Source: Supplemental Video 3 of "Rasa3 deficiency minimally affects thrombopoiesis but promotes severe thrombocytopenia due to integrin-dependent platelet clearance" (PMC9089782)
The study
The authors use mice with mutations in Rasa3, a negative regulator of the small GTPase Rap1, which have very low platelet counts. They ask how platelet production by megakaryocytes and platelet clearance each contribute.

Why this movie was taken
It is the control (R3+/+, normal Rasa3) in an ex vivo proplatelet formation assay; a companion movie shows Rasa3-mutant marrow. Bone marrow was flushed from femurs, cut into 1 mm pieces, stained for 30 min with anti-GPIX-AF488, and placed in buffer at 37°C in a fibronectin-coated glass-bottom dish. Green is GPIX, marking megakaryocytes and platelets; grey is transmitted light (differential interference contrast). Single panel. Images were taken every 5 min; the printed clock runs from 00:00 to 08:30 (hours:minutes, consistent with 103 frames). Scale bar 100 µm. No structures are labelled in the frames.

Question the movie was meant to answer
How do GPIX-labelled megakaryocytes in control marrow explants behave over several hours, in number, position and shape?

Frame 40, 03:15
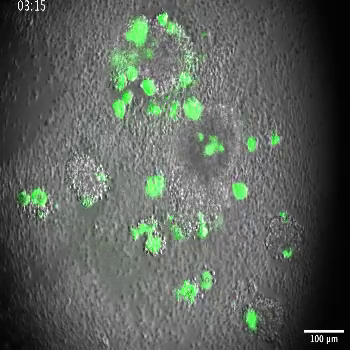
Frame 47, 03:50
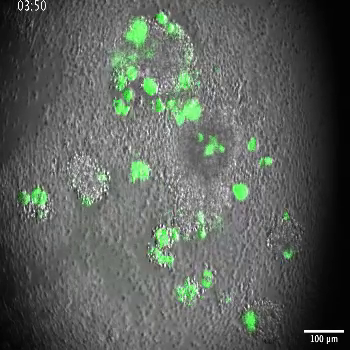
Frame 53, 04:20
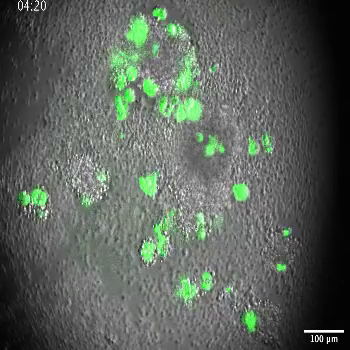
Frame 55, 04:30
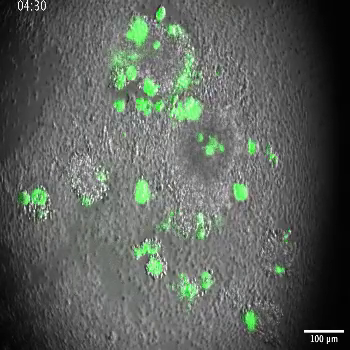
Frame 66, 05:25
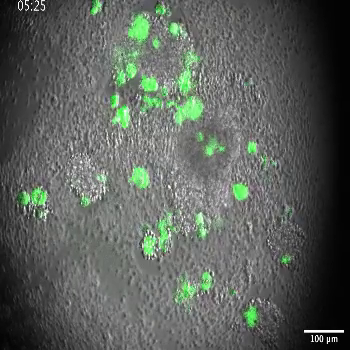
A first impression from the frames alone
One of two adjacent anchored megakaryocytes frays and fragments while the other stays compact. Seen: from about 03:15 one cell loses its smooth edge, develops patchy arms, and breaks into lumps by 07:30. Its neighbour, about a cell's width away, stays compact to 08:30. Shared fluid, temperature and substrate argue against drift as the cause. Inference: they differ in maturation, adhesion or viability. The ragged arms could be coarse proplatelet remodelling, blebbing or cell death. This is the cleanest within-field contrast in the movie.

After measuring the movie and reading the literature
One megakaryocyte frays into pieces, neighbour stays round
In normal mouse marrow kept in a dish, one platelet-making cell frays into lumpy arms while the cell beside it stays round; this is probably one cell starting to make platelets and one not, which is ordinary in a test where about a third of such cells respond.

Megakaryocytes in cut marrow move to the edge or fall out, and some then reshape into proplatelets, the lumpy strands that become platelets. The assay counts how many do so. The first reader picked two neighbouring cells with opposite fates in control marrow.

What cannot be tested comes first. The movie has no tubulin, viability or ploidy marker and no optical sections, so proplatelets, death and a loosening cell cluster cannot be separated directly, and one pair cannot show a cause.

The contrast itself is real. In frames 12-20 both cells are round and alike in size (1231 and 1069 µm²). By frames 70-85 the left cell's circularity has fallen from 0.93 to 0.49 and it spreads over 3134 µm²; the right one keeps 0.86-0.89 and about 1250 µm² to the end. Drift is at most 2 px and no frames repeat. Among eight stationary control bodies that I could follow separately, one frayed and seven stayed compact while in view; four more could not be scored. So fraying is the exception in this field, and the compact neighbour is typical.

Details need correcting. A transient arm appears at 02:20, before persistent fraying at 03:15-03:35. The right cell settles only at about 00:55, and the left one starts half buried in a granular marrow fragment, so their surroundings are not identical. The left mass ends about 40 µm from its start.

The most likely reading is proplatelet formation in one cell and not, yet, in the other, at about 70%. Lengthening, changing chains of green fit it. Several measurements weaken it. Other bodies also enlarge without fraying, so early growth is not a sign of the process. The left cell's area falls again to 2256 µm². Its arms nearly all point left, as a current could produce. Green bodies pass close by at frames 73-80 and may add pieces. Ragged bodies exist in the mutant movie too. Published work ties apoptosis markers to proplatelet formation in culture.

In the mutant movie none of eight stationary bodies goes from round to frayed. With one field per genotype and mobile cells left out, this does not test a genotype difference.

Figure 2C gives about 31% proplatelet-forming megakaryocytes in control explants, so unlike neighbours are expected. Figure 2A crops another part of this movie. An earlier Rasa3 study followed a released control cell into the proplatelet stage in a similar assay. This is an illustration of a plotted result; only the side-by-side pairing is unreported.

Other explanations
1. Death with blebbing, about 15%. For: ragged fragmenting outline, hours in simple buffer, late fall in area. Against: green spreads into long chains rather than shrinking and rounding. No viability dye, not excluded.
2. A cluster of small cells or adherent platelets loosening, or drifting megakaryocyte pieces sticking, about 13%. For: it abuts a granular fragment; mobile green bodies pass close at frames 73-80; largest single-step change in summed green is higher after frame 39 than before (saturated display). Against: one smooth outline at frames 12-20 (solidity 0.96) and no arriving body seen during frames 12-38. No optical sections.
3. Drift, focus or display artefact alone, about 2%. Against: the neighbour is stable in area, shape and place; reference drift 2 px or less.

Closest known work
Nearest: PMC4072513 (opened): Rasa3 control and inactive marrow explants filmed every 10 min; counts released, spreading and proplatelet-forming megakaryocytes and follows one released control cell into the proplatelet stage. Same: assay type and single-cell sequence. Differs: bright field, comparison between genotypes.
PMC9089782 (source, opened): same movie; gives the fraction forming proplatelets.
PMC12507435 (opened): explants, percentage of megakaryocytes extending proplatelets at 3 and 6 h.
PMC11186502 (opened): virtually all proplatelet-forming megakaryocytes were in G1; a candidate reason for cell differences, not tested here.
PMC4397066 (opened): links apoptosis markers to proplatelet formation in cultured human cells, so shape does not cleanly separate the two.
Left as new: only that in one control pair less than 50 µm apart, one cell frayed and one did not; no new principle.

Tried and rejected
Boxed solidity that included the neighbour's edge gave falsely low values before frame 40; replaced by single-object measurement.
Early enlargement as evidence for proplatelet formation: withdrawn, since compact bodies also enlarge.
Mask turnover: overlap fell from 0.82 to 0.66 at the left cell, 0.85 to 0.80 at the right; neighbourhoods overlap, supporting only.
Angular change per frame as a measure of swinging arms: rejected, the compact cell gives a larger value (17.7 versus 8.8 degrees) from noise.
Summed green as GPIX amount: rejected, display saturated.
Unboxed object measurement merges touching cells (138,32; 193,109; 149,87; 185,79; several in Video 4), so those bodies were scored by eye, unblinded.
Stationary bodies were chosen by persistence in place, which misses cells that drift or disperse; a mobile green mass in Video 4 changes shape.

